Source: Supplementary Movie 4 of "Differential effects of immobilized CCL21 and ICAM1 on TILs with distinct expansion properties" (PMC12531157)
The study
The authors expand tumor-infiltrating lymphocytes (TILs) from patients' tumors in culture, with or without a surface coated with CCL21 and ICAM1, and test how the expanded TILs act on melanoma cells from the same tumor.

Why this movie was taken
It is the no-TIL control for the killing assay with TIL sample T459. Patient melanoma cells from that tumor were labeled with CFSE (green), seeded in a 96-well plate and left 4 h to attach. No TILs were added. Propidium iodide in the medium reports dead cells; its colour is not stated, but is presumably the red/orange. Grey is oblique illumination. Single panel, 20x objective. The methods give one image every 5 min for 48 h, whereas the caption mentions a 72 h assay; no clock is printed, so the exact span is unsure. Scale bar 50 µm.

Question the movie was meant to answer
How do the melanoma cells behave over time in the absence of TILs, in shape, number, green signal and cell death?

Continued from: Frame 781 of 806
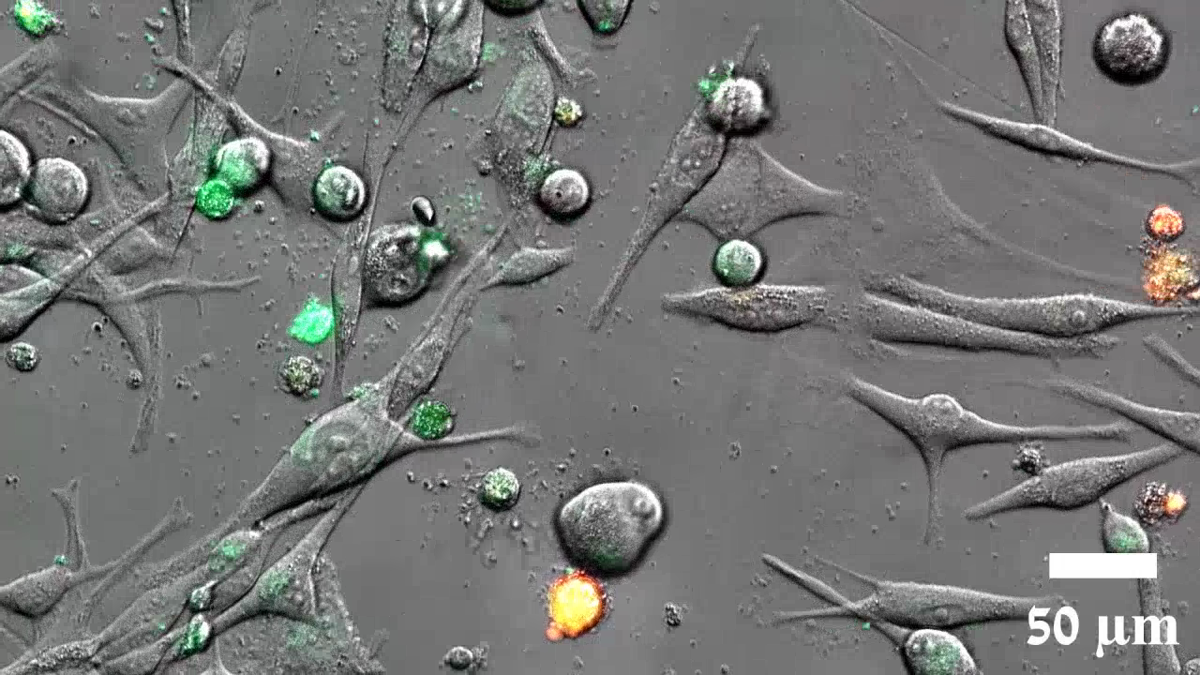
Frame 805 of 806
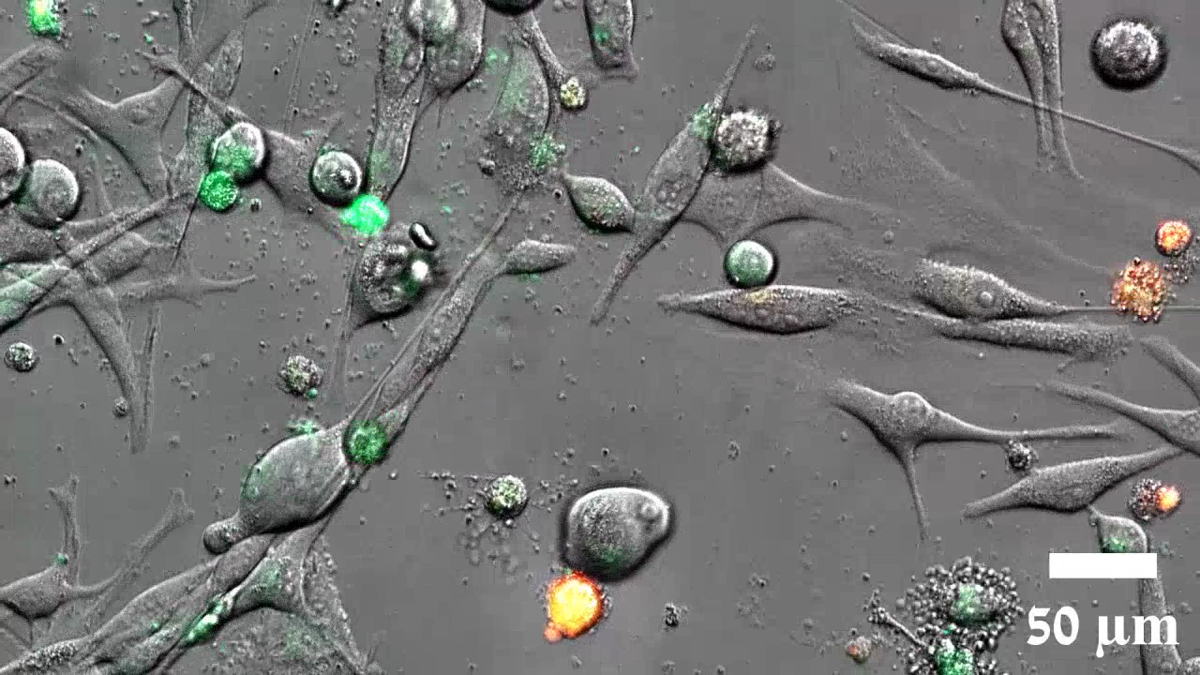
The culture ends with two more melanoma cells probably dying by apoptosis without TILs. At the lower right, the CFSE-labeled round cell bursts into blebs within about 10 minutes, and its long process breaks into a beaded strand that stays stuck down. Its spread neighbor keeps its elongated shape for another 50 minutes, then blebs and collapses within about 20. Both clusters retain CFSE and lack clear propidium iodide staining, as expected before secondary membrane rupture, so an endpoint count by that dye would miss them. A granular body beside them does gain weak stain at the very end.

The central cell keeps its side process and visible nucleus until the last 20 minutes, then withdraws the process and swells into a smooth oval in which I can no longer make out the nucleus. This could be mitotic rounding or lost adhesion; the movie ends before it resolves.

At the crossing, the small sphere that had lost its CFSE and turned refractile tapers into a spindle, so it was alive, and attachment continues to the end. The CFSE-bright body is carried upward again, about 55 µm, as its host spindle contracts that way. The large rounded survivor still excludes propidium iodide.

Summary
Patient melanoma cells without TILs attach by adhesion and actin-driven protrusion, then move, divide and sometimes die. Assuming 5 min per frame, the movie spans about 67 h. At the start, most cells are round and CFSE-labeled, and few are spread. Over the first 8 h some extend processes, while the bipolar cell loses both of its own and rounds up. At about 9 h a cell that has been round throughout divides, and at about 10 h an already fragmented cell takes up propidium iodide, the first clear death. Further divisions follow at about 14 and 17 h. From about 17 to 25 h, more cells spread, round up or die, and the partner of a long-rounded cell goes from blebbing to membrane rupture. At about 33 h two spread cells round and divide, one apparently into three or more cells. From 40 h onward, the elongated cell advances and retreats, another round cell divides at about 50 h, and scattered deaths continue. Two neighboring cells bleb and collapse in the last 2 h. By the end, spread cells dominate, with mostly faint CFSE.

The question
Partly answered. Without TILs, the cells change from mainly round to mainly spread and remain motile, but rounding stays reversible (frames 1, 101, 305, 485, 805). Attached cells visibly increase, through late attachment, arrivals and at least five clear divisions (near frames 111, 167, 211, 399 and 609), but net proliferation cannot be measured. The CFSE-labeled area falls from about 8.5% to 1.6% of the field; thinning, protein turnover, division and bleaching could all contribute, and round or fragmented cells often stay brighter. Death is sporadic, with no population-wide collapse. Propidium iodide marks some deaths (frames 137, 305, 421, 485) but misses recent ones (frame 805), and covers about 1% of the field at the end. In the field with conventionally expanded TILs from the same tumor (Supplementary Movie 5) it covers about 4%, but one field each, with different backgrounds and starting cells, cannot give a background death rate or prove TIL-specific killing.

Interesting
1. Propidium iodide lags behind apoptosis-like collapse by roughly five hours. The rounded pair's lower cell blebbed at about frame 219 but stained only near frame 275, and some stained bodies later faded or lost their stained part. Endpoint staining probably undercounts death. I am fairly sure of the lag, less of the mechanism. Test with a caspase-3/7 reporter, annexin V and tracking, with and without caspase inhibition.

2. Sudden CFSE loss is not death. One small cell lost most of its CFSE within an hour (frames 165-175) while spreading, excluded propidium iodide, and divided about 19 h later. I am sure of its survival, not of how the dye left. Test with a second, genetically encoded label.

3. Rounded cells can be viable. Two divided after long rounding, one daughter spread only some 20 h after birth, and one large cell stayed round for about 60 h without staining or dividing while its partner died. That cell could resist detachment-induced death, or be polyploid, senescent or arrested; its state is a guess. Another cell, with several nucleus-like profiles, apparently divided more than two ways. Test with a live DNA stain, a cell-cycle reporter and re-plating on adhesive matrix.

4. Round cells and debris ride along spread cells for tens of micrometers, sometimes reversing with their host. Rearward cortical flow or simple towing could move them. I am sure of the transport, unsure of the cause. Test with inert beads, actin imaging and myosin inhibition.

